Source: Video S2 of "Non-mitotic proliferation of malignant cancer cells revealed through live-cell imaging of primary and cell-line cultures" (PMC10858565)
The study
The authors use live-cell imaging to follow the behaviour and proliferation of cells cultured from patients' brain tumours, and of cancer cell lines with or without anti-cancer drugs.

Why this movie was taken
It compares individual cells in primary cultures from several patients. Nine clips (A–I) play one after another: Case 1 (A, B, I; second-recurrence Grade III hemangiopericytoma, chemotherapy before surgery, cultured drug-free), Cases 3, 6, 8 and 9 (meningiomas), Case 7 (recurrent meningioma or breast cancer metastasis; the paper is inconsistent) and Case 70 (brain metastasis of breast cancer). The frames shown are grey, relief-like transmitted-light images with no colour marker. A related figure for clip I used Hoechst 33342 (DNA dye); no stain is evident in the last frame. Methods give time-lapse every 5 min at 10X, or 8 min with Hoechst; which applies to each clip is not stated. Scale bar: 50 µm in A by the caption, though its frame label reads "50 pixels"; 20 µm in the others.

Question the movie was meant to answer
How do the shape and extent of individual tumour cells change over time, and does the cell body stay in one piece?

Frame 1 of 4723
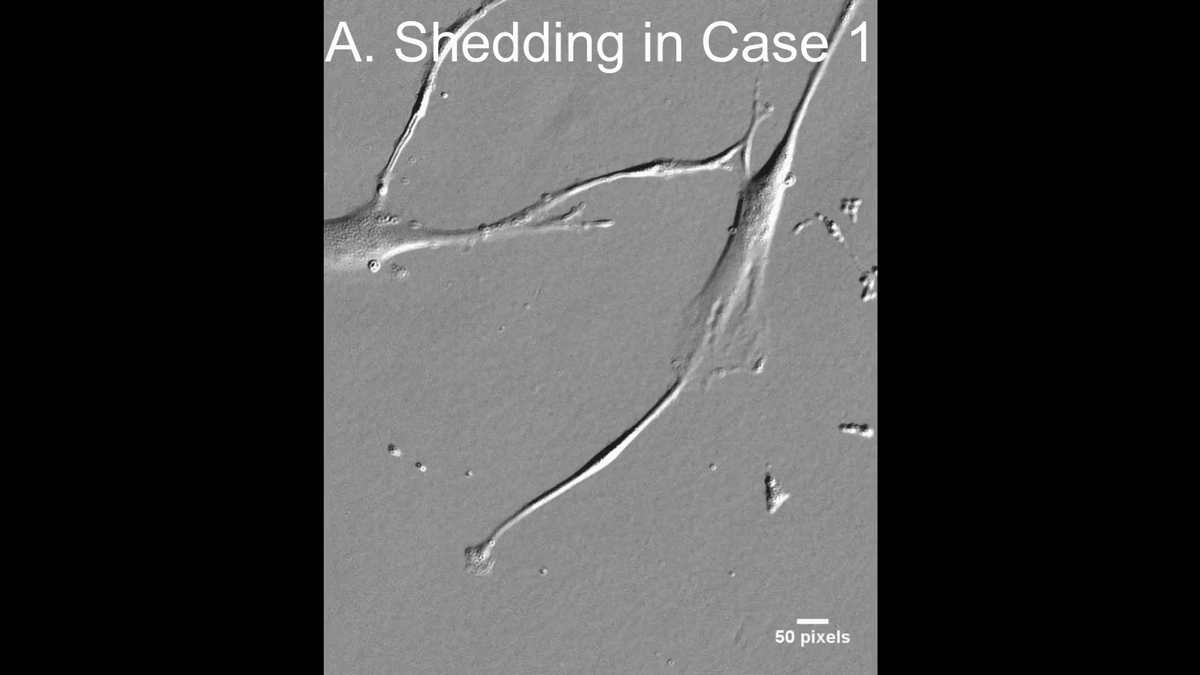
These are tumour cells from Case 1, a twice-recurrent Grade III hemangiopericytoma, growing drug-free on a flat surface after the patient's pre-surgical chemotherapy. A mesenchymal cell like this normally holds its shape by balancing forces: actin polymerisation pushes thin lamellae outward, adhesions anchor them, actomyosin pulls inward, and microtubules support long processes. When it moves, the rear must let go. If adhesion outlasts contraction, a tail stretches, thins and can tear, leaving membrane-bound cytoplasm behind. The clip, labelled as shedding, asks whether the cell body stays whole as its outline changes.

Both cells are now well attached and highly polarised. The central cell has a slender body with a thin, ragged-edged lamella on one flank, and a long process runs from it to a small, spread foot, probably an adhesion holding the process taut. That process is thicker midway, so cytoplasm is unevenly distributed along it, and it still looks continuous with the body. The neighbour extends branched arms, one ending close to the central cell, though contact is uncertain. Granular clumps and beads already lie on the substrate; they could be earlier cell fragments or culture debris. One frame cannot show whether the processes are extending or retracting.

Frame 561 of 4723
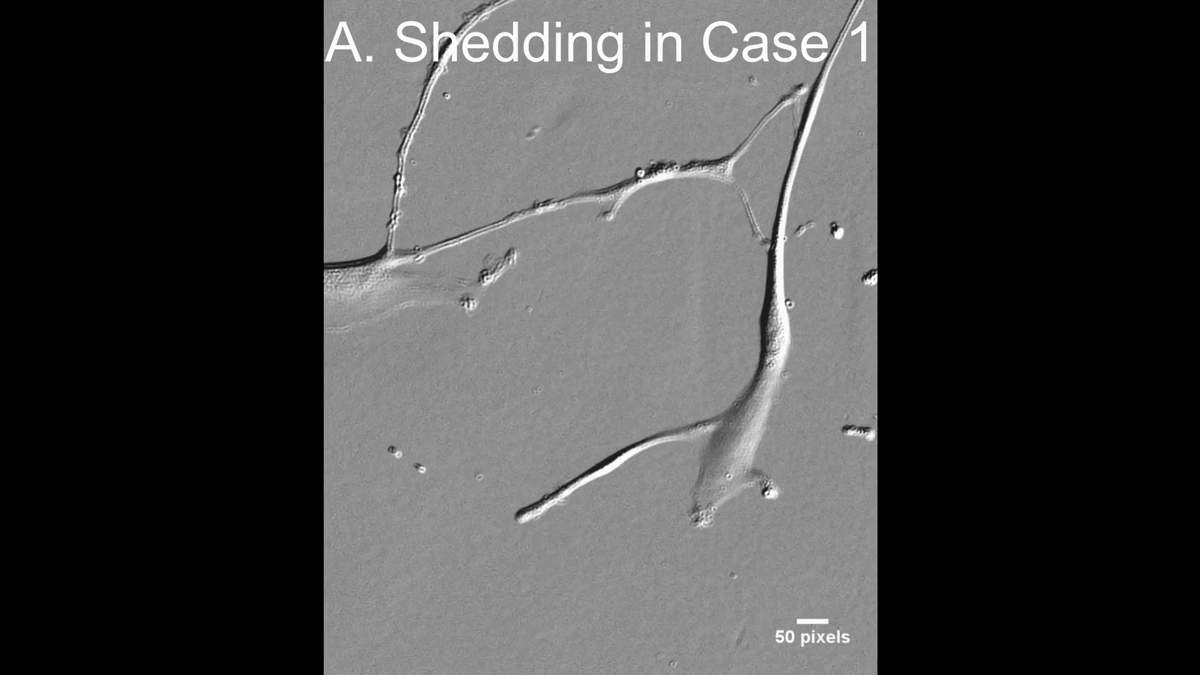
The central cell is migrating and choosing a new front, and so far it stays in one piece. The thin flank lamella becomes its main protrusion: it fans out away from the long footed process, probably by actin polymerisation, then narrows into a thicker, tapered front with two arms, one reaching a granular clump on the substrate. The granular cell body follows, probably pulled by actomyosin, while the process behind it lengthens into a tail.

The old footed process bends as the body shifts, and its tip lets go more than once. Early on, the spread foot shrinks to a blunt end that draws back. The tip then pushes out again, rebuilds a splayed foot near the old place and reaches slightly beyond it, before this foot also collapses and recoils late in the interval. This supports the foot being an actin-rich adhesion that the cell releases and remakes, and neither release leaves an obvious fragment.

The neighbour withdraws one side twig and extends another that meets the central cell's tail, although fusion or adhesion cannot be judged. Its own new protrusion ends beside granular material that has newly appeared there, possibly shed cytoplasm, but its origin is unclear.

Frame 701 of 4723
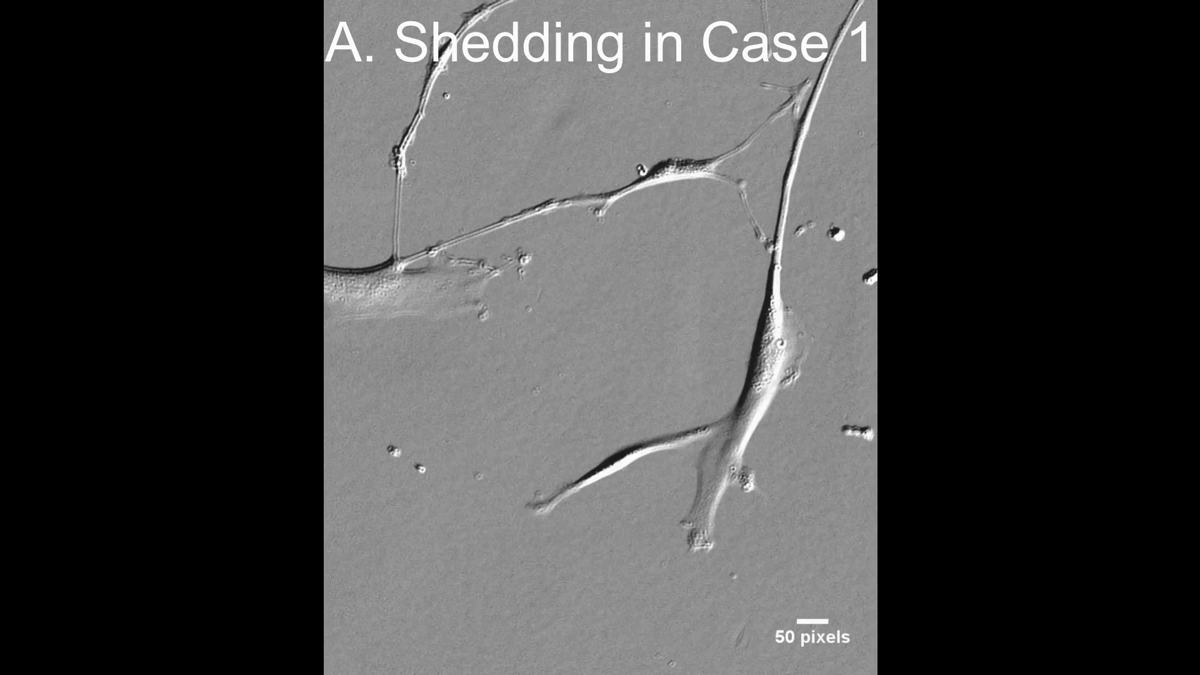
The central cell keeps moving toward its newer front, still in one piece. Its granular body advances, leaving more of its length as thin tail, while the leading arm gains a little ground and a faint lamella opens on the flank. The old process that released its foot first recoils further, then pushes a thin, splayed tip back out, so it was not simply being resorbed: actin growth and re-adhesion probably resumed there. The granular clump shifts toward the body as its connecting arm shortens, suggesting it is tethered and pulled by contraction.

Around the neighbour, the granular material I considered possible shed cytoplasm rearranges into small branches along the advancing lamella, which favours an active, attached cell edge. Its twig to the tail becomes faint and beaded, yet no clear separation lasts. Beads on its upper process gather away from the body, leaving a thin thread: cytoplasm is probably draining along it, a plausible prelude to breakage, but detachment is not yet evident.

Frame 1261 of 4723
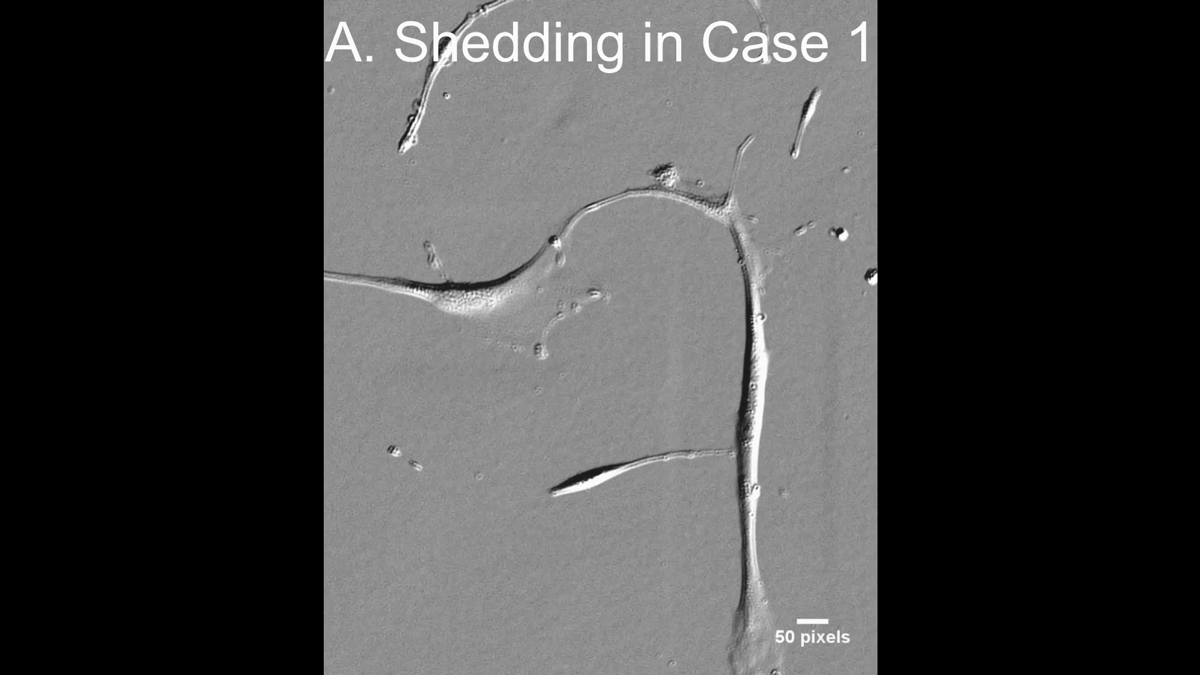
The central cell no longer stays whole: it leaves part of its tail behind. As the body moves along its leading arm and spreads a new lamella ahead, the trailing process thins and beads, then parts close to the body late in the interval, and the body-side end snaps back into the cell at once. The distal part still runs on out of view for a while; its far link then thins and parts too. Only this second break leaves a short, tapered piece isolated on the substrate, with no visible bridge on either side. Traction at the front probably outpaced release at the rear, and the piece drawing up into a spindle suggests residual contractility.

The neighbour parts from its upper process too. The drained thread fades and disappears as the body advances, supporting drainage before breakage, though the process continues out of view, so it may not be an isolated fragment. The neighbour's lamella also withdraws, leaving beaded strands resembling retraction fibres.

The central cell's side process may be next: its neck thins while cytoplasm stays in a distal spindle, but a thread still connects it. The two cells now meet at a granular junction; contact is clear, fusion is not.

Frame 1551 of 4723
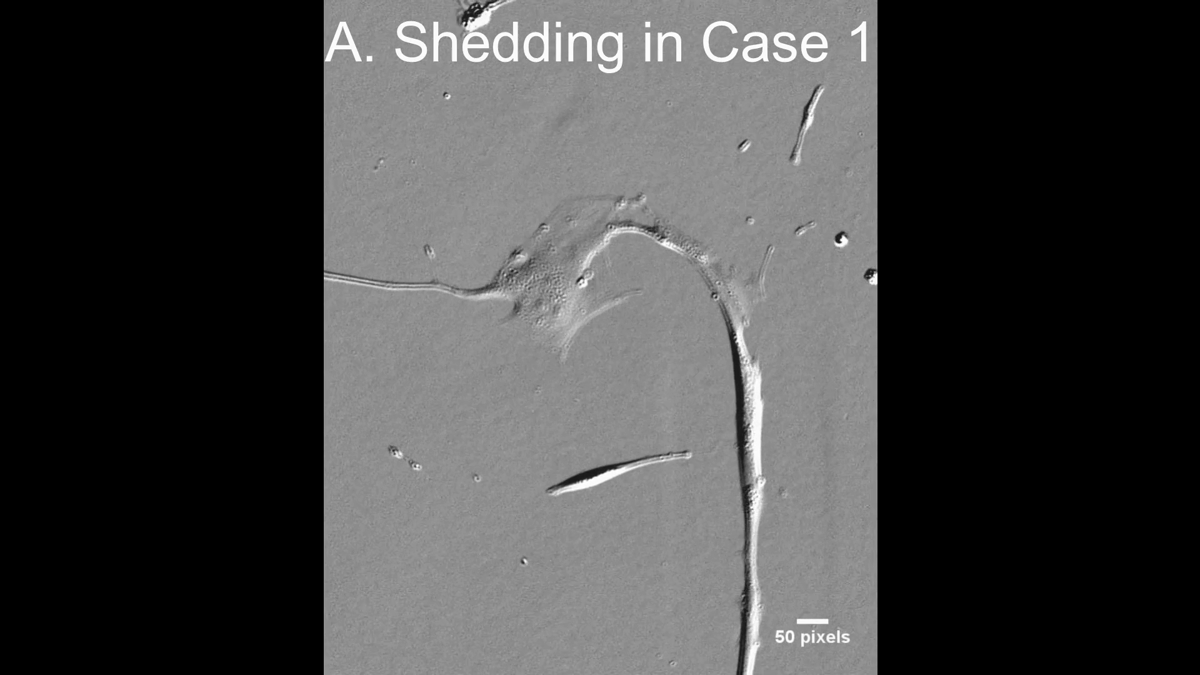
The central cell sheds a second, larger piece. The thread to its side spindle thins until it is barely visible, and the thicker neck draws back along it to a blunt tip before the thread fails in the second half of the interval. The thick spindle stays put and keeps its shape. It probably remains adherent with an intact membrane, as the first fragment does, but whether it contains a nucleus cannot be told.

A small twig anchoring the bend where the cells meet is also shed. Its base thins to a thread and parts, and the tip draws up into a short, dense rod that stays isolated on the substrate. The bend then rounds off and shifts inward, as expected if that anchor had been resisting tension. Late on, the neighbour's former upper process recoils abruptly, so it was still under load after separation.

The neighbour itself spreads: its granular body flattens into a broad lamella and advances toward the central cell, drawing out its still-attached tail. The lamella re-covers the beaded strands, so these were probably a reusable adhesive track and not permanently shed. The cells remain in contact; fusion is unresolved.

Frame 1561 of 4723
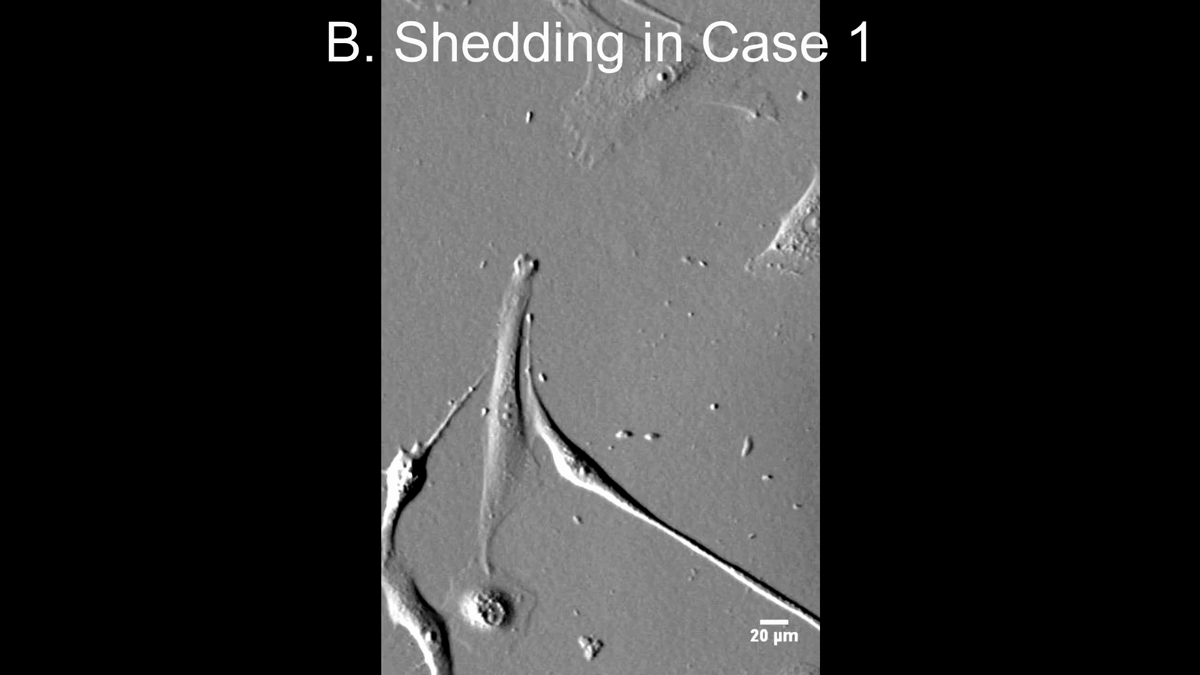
The movie cuts to another group of Case 1 cells, so the differences from clip A are not changes in the same cells. The new field shows the same tumour's cells in several mechanical states. A long, flat central cell is thinly spread and tapers at one end toward a rounded, granular body ringed by a thin skirt. This body could be a separate cell rounding up for division or death, or a cell only loosely spread; whether the taper joins it is unclear.

Beside the flat cell, a thicker spindle cell has a compact body and a long, straight process, probably held taut between distant adhesion and actomyosin pull. On the other side, a neighbour reaches the flat cell's flank through a thin, beaded thread. That uneven cytoplasm resembles the tails that parted in clip A, making the thread a candidate for breakage, but beading alone does not predict it. No shedding can be judged yet, and the small particles nearby are of unknown origin.

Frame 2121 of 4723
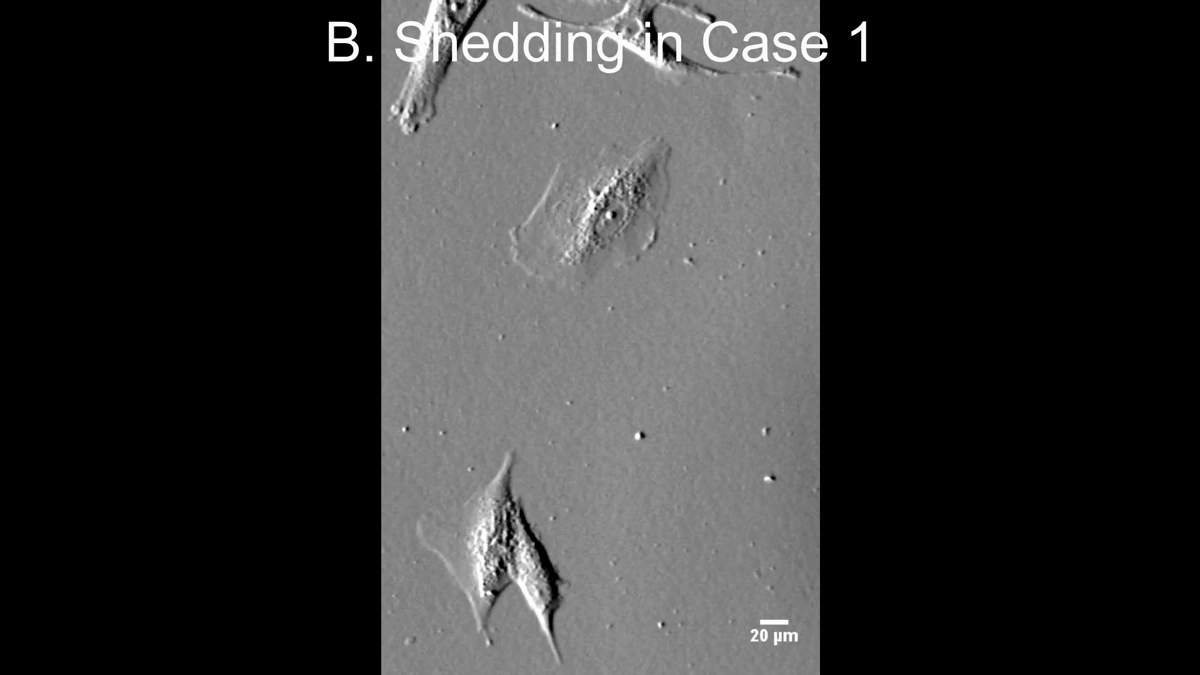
These Case 1 cells mostly pull their extensions back in, but one process tip is shed and then apparently picked up by a neighbour. The flat central cell contracts into a narrow spindle with a long process; its tip then lets go as the body slides toward the granular cell beneath. That cell is probably the former round body, now well spread, which argues against death; I see no sign that it divided. The two now lie side by side with short tapered tails, and fusion cannot be judged.

Just past the middle of the interval, the spindle pushes a thin, branched process back out. Its thread breaks near the body, and the branched tip lies alone on the substrate, where it draws into a small knot. At the same moment a flat cell above extends a long process that reaches the knot, and its end becomes a dense, granular knob at that place. The neighbour has therefore probably taken hold of the piece, although adhesion, fusion and engulfment look alike here. That process later smooths, shortens and disappears as the cell spreads a broad lamella, and nothing is left on the substrate. Captured cytoplasm was probably drawn in with it, so shedding here is brief and leaves no lasting fragment.

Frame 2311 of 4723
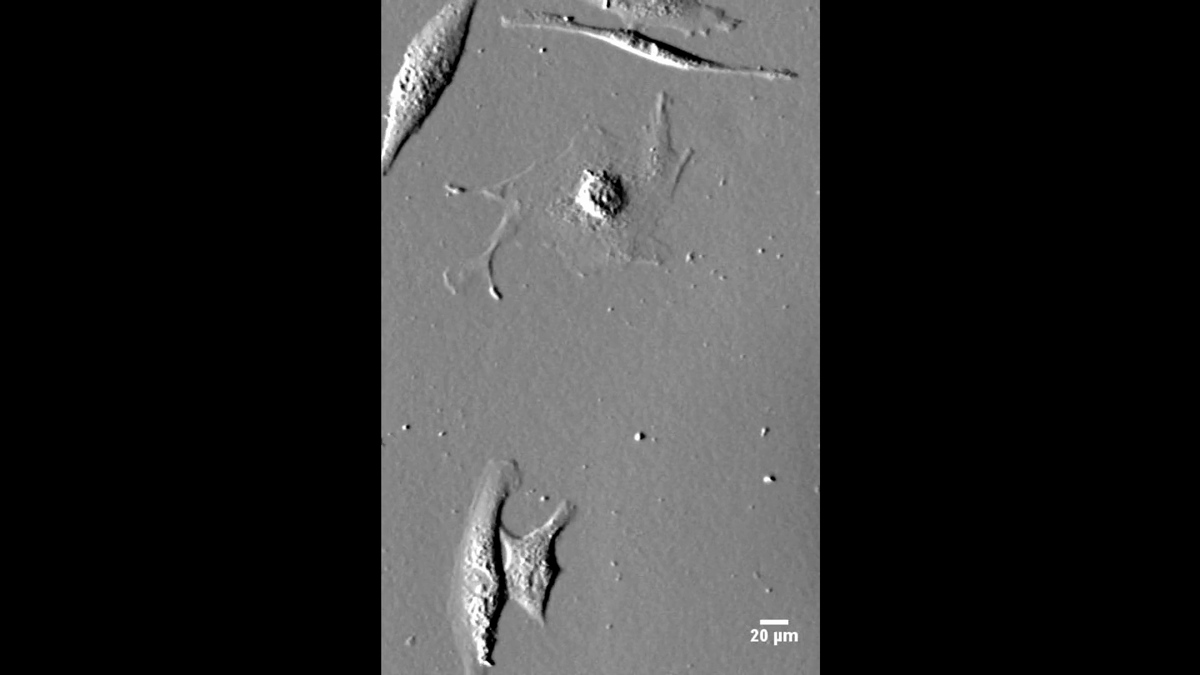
The upper cell redistributes its contents: cytoplasm gathers into a thick central mound while its margin stays spread and active. Early on, the contents briefly part into two separate humps, perhaps the nucleus and a mass of granular cytoplasm, which then come back together as one. The thin sheet around them never parts, so this is not division or fragmentation. The margin then spreads again and sends out branched arms with dense tips, some joined to the body only by a barely visible film. Probably actomyosin compacts the centre while actin growth and adhesion hold the periphery. The arms could be cut off if that film fails, but separation is not established.

The lower pair behave differently. The left cell extends a slender process, then shortens it quickly and opens a broad lamella from the same side. The tip is drawn in and no piece remains where it lay, so this is retraction and not shedding. Its companion shortens its tail and grows two horns. A gap opens between their upper parts, and a distinct boundary persists below, so they look like touching neighbours, which weakens the case for fusion.

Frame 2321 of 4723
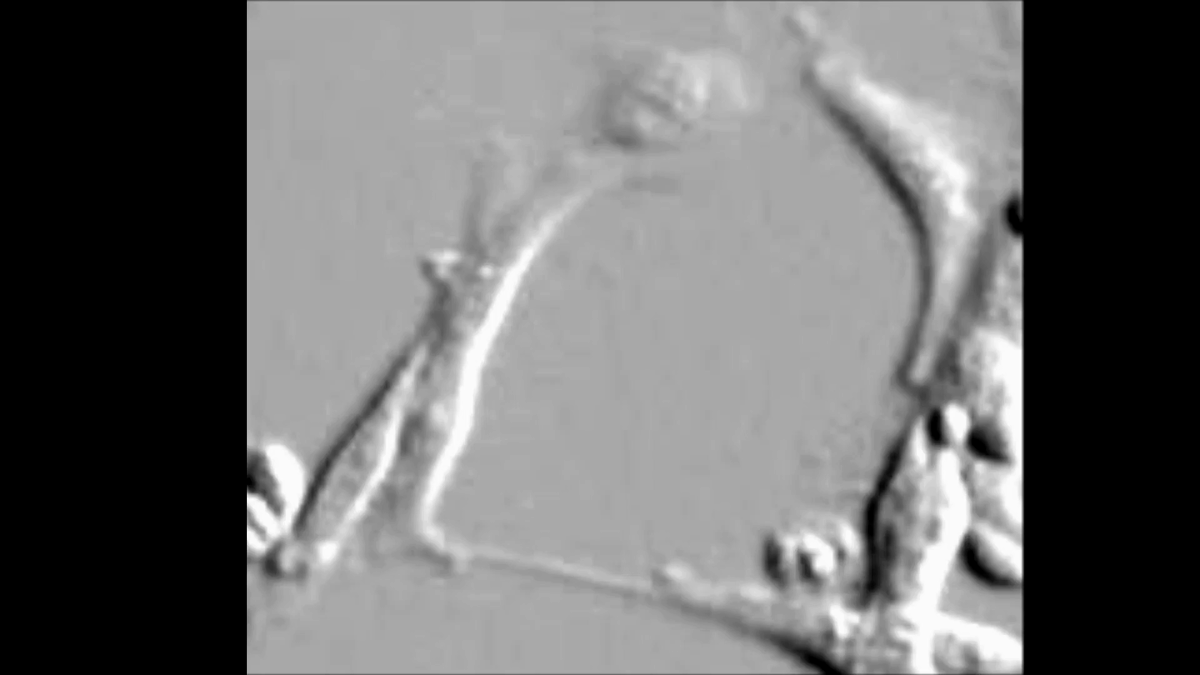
The movie cuts to a different culture, probably a meningioma (Case 3 if the clips follow case order), so nothing here continues from clip B. These cells stay linked across open substrate by long extensions that look held under tension. A cell at the edge of the cluster sends out a process that tapers into a thin strand and reaches the sharp corner of a slender pair or forked cell. That cell's smooth, inward-curved margin runs up toward a faint, granular, rounded body. In other adherent cells, such arcs form where contractile actomyosin pulls between fixed adhesions, so the corner is probably an anchor point.

The strand is the obvious place to watch for thinning and breakage, but whether it is continuous with the slender cell or merely touches it is unclear. The faint body could be a thinly spread cell's nuclear region or a separate cell. Compact, rounded bodies around the cluster may be dividing, dying or loosely attached cells, or shed pieces. No shedding can be judged yet.

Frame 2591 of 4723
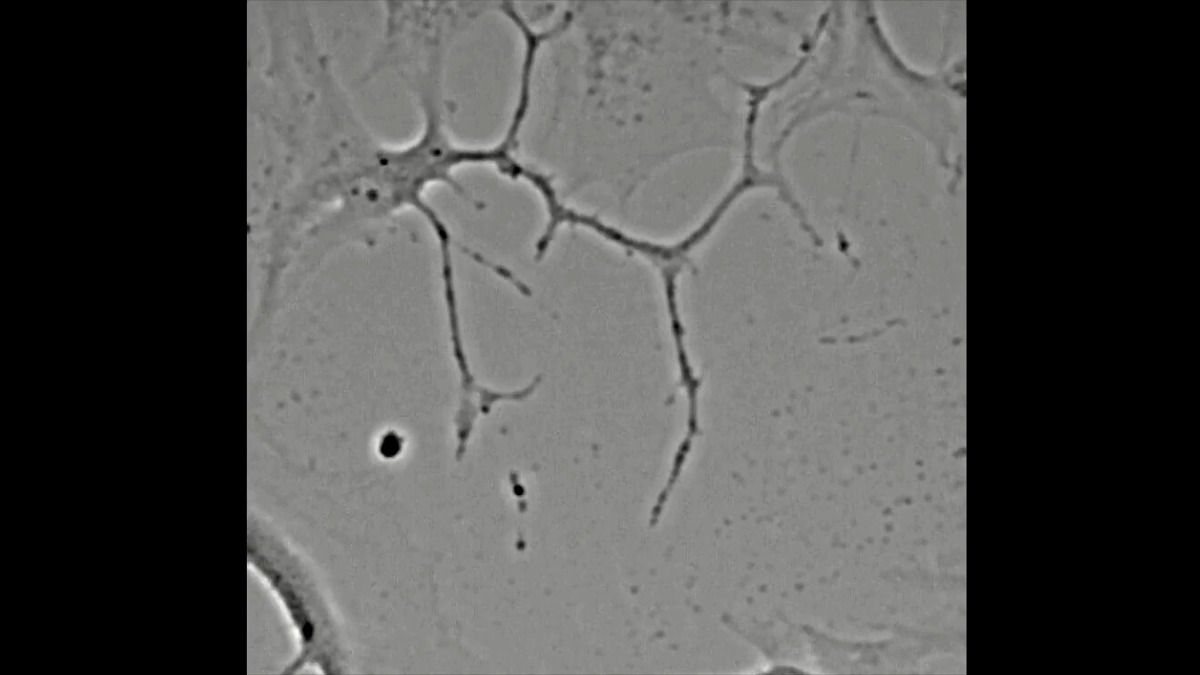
The Case 3 cell (the label confirms the case) gives up its long bridges and pulls into a compact, spread body. Only nine separate images make up this stretch, so each break falls unseen between two of them. Its lower corner lets go first: the strand to the cluster stays continuous but swings into a straight diagonal, as expected if an anchor yielded under tension. That bridge then disappears, leaving a short process on the cluster cell. Meanwhile, the neighbouring spindle or second arm thins into a long thread running to the distant rounded group. This thread becomes too faint to follow midway, a thicker extension reappears along the same path, and finally the gap is clear. A tapered stump is left with the group, probably cytoplasm, although it could belong to a cell there; by the clip's last image it can no longer be seen as the group shifts out of view. The cell's own nuclear region now suggests that the faint body above is a separate cell.

The movie then cuts to another culture, probably Case 6. A flat cell bears branched, beaded processes; isolated beaded pieces near their tips could be earlier fragments, but their separation is not shown.

